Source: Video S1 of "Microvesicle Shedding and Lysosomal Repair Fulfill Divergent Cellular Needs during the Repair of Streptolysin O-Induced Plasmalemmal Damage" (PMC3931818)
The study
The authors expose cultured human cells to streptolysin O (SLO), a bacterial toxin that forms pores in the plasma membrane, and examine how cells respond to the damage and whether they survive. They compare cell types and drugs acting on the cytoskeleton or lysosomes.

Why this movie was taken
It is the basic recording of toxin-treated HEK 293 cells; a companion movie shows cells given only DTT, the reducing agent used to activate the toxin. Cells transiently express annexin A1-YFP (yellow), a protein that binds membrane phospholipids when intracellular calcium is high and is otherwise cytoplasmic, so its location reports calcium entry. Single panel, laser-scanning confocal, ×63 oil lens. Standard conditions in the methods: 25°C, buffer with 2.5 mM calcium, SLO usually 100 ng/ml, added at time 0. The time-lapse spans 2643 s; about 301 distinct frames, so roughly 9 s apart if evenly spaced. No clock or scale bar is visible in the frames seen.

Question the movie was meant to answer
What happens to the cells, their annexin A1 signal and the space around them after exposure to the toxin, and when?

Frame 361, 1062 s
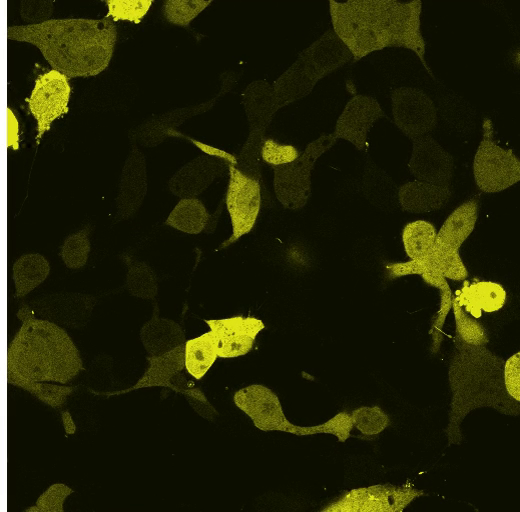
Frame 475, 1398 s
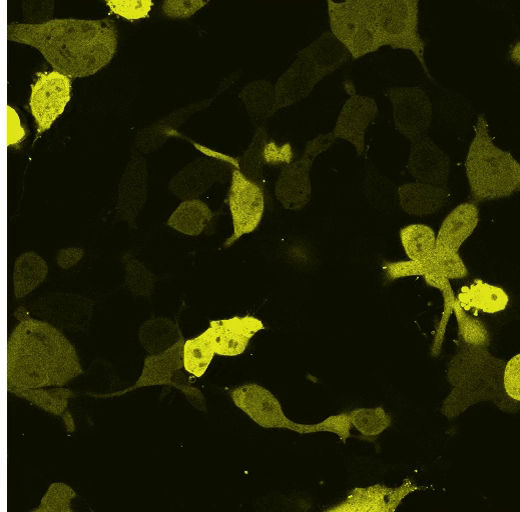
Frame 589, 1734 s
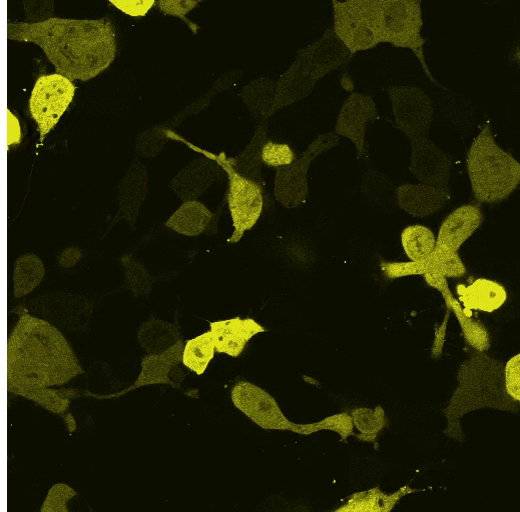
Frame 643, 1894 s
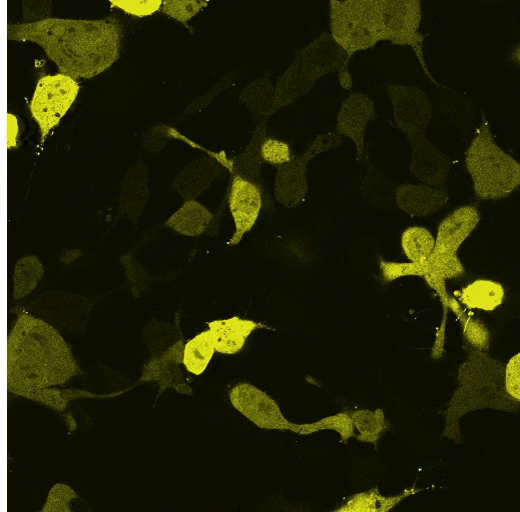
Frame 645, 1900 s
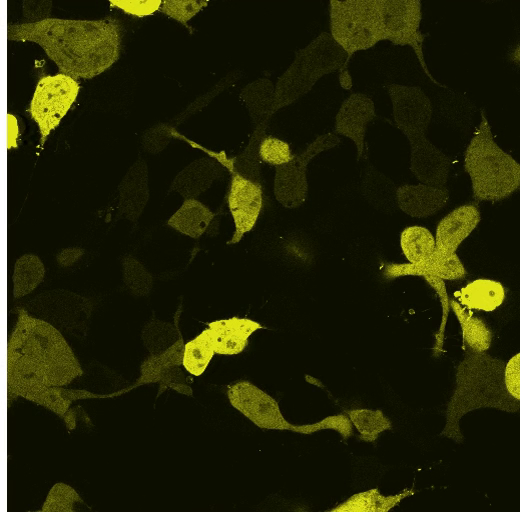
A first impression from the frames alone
An annexin-rich bleb switches from ring to filled, then is taken back instead of shed. Within one scan, at about 1457 s, the ring is replaced by an evenly filled bleb. It stays about 1.5 times as bright as the body to about 1520 s, is smaller at 1584 s and is a knob by about 1678 s, when process and body look continuous and the body has recovered its signal. A damaged bleb is often expected to be shed or to lyse. Here the cell appears to reseal it, release annexin back into cytosol and recover the material. The excess in the bleb could come from annexin loaded while calcium was high and then slow to escape through a narrow neck. Ring and filled bleb may be different structures, since the switch takes only one scan.

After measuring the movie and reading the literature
A toxin-damaged bleb fills and is drawn back
In one toxin-treated cell, a bubble on its arm follows a brief ring of the calcium-responsive protein, fills evenly, stays attached and is absorbed back over about three minutes while the cell body regains most of the signal it lost.

What cannot be tested comes first. The movie has no calcium probe, dye, actin marker or z-stack, so resealing, pore removal and contraction are inference. Everything about absorption rests on one bleb in one cell.

The observation itself is real. At 1416 s the base of the process brightens. At 1451 s it carries a small annexin ring beside a solid bright mass, and one scan later a larger, evenly filled bleb covers that place. The pixels are not clipped and the scans are not repeats. The bleb is 1.9 times as bright as the body at 1457 s and 1.6 times at 1522 s. It shrinks while attached, and is a knob by 1681 s.

The reader's proposed test mostly succeeds. Process and bleb signal goes 40k, 121k, 36k, and body signal 185k, 125k, 172k. The mirror image holds for fifteen choices of boundary and threshold, and a fixed spot inside the body dips from 138 to 117 and returns to 132-135. Neighbouring cells do not follow. However, the sum rises 10% and ends 7% low. Weaker anticorrelation also occurs at other times in this cell; only the size of this exchange stands out. An automatic ring search was not specific.

The best account is local calcium entry, annexin loading, filling of a bleb, a calcium fall that frees annexin, and withdrawal through a narrow neck (about 65%). The body never shows an annexin ring. Video S6 supports the ring-to-filled step: one bleb, unchanged outline, 193 against 78 afterwards. It does not replicate the rest: that bleb only halves in area, and its main reference cytosol declines steadily without recovery. The DTT-only field shows nothing similar.

Little is new. Fig 5 and Video S6 already report the ring-to-filled switch in HEK 293 blebs, one of them on a process, and Fig 4 shows it in protrusions. The other figures do not follow this bleb. A review states that most large toxin-induced blebs retract and that they may confine calcium. High calcium in expanding and low calcium in retracting blebs is known without toxin. The reader's premise that damaged blebs are usually shed or lyse is therefore a poor baseline.

What remains is a well-resolved single example of known behaviour. Calcium imaging with an impermeant dye, in three dimensions, would separate repaired toxin pores from an ordinary bleb cycle.

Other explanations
1. Ring and filled bleb are different structures (about 25%). FOR: 9 px against 16 px, one scan between. AGAINST: the filled bleb covers the ring position; S6 shows the switch in one outline.
2. Ordinary bleb cycle with channel-mediated calcium and no toxin pore in this bleb (about 25%; not exclusive of 1). FOR: expanding blebs have high, retracting blebs low calcium without toxin (PMC7817837). AGAINST: toxin present, nothing comparable in one DTT-only field. Not decidable without dye.
3. Detached or left the slice (about 7%). AGAINST: smooth attached shrinkage; neighbours unchanged; body regains signal.
4. Shape change alone moves signal across the body/process boundary (about 10% for the whole effect). FOR: anticorrelation occurs elsewhere in this cell. AGAINST: fixed body spot also dips and recovers; result holds for five boundaries.
5. Thickness or display scaling explains the brightness (about 10%). AGAINST: not clipped; the thick body is dimmer. Gamma unknown.
6. Lysis of the bleb (about 2%). AGAINST: signal fades with the outline over about 150 s.

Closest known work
Nearest opened: PMC3931818 (the source): same toxin, cells and reporter, ring-to-filled bleb. Differs: no absorption, no body measurement.
PMC6420883 (opened, passages): review saying large blebs in pneumolysin- or SLO-damaged cells were proposed to confine calcium, annexin A1 is found in large blebs, and most large blebs retract. It cites Babiychuk 2011 on blebbing and lysis, not opened.
PMC7817837 (opened, passages): calcium high in expanding, low in retracting blebs without toxin.
PMC4632591 (abstract only): model of bleb retraction. PMC11398502 (abstract only): annexin vesicle secretion after damage.
Left as new: only one example measured from loading to absorption with body loss and regain.

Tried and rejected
Clipping, repeated frames, bleaching and focus change, ring in the body: all rejected. Boundary and threshold choice: 15 combinations agree. Same-length windows in the same cell: anticorrelation recurs, size does not. Automatic ring search: not specific, so not used as evidence. Bright-transient search: 92 objects in the main movie, this one second-largest, the larger being an opening focus jump; S2 has five, all beginning in frames 1-3. Other main-movie blebs (frames 741-795, 157-217): no clear ring. S8 every tenth frame: torn protrusion, no equivalent bleb seen.

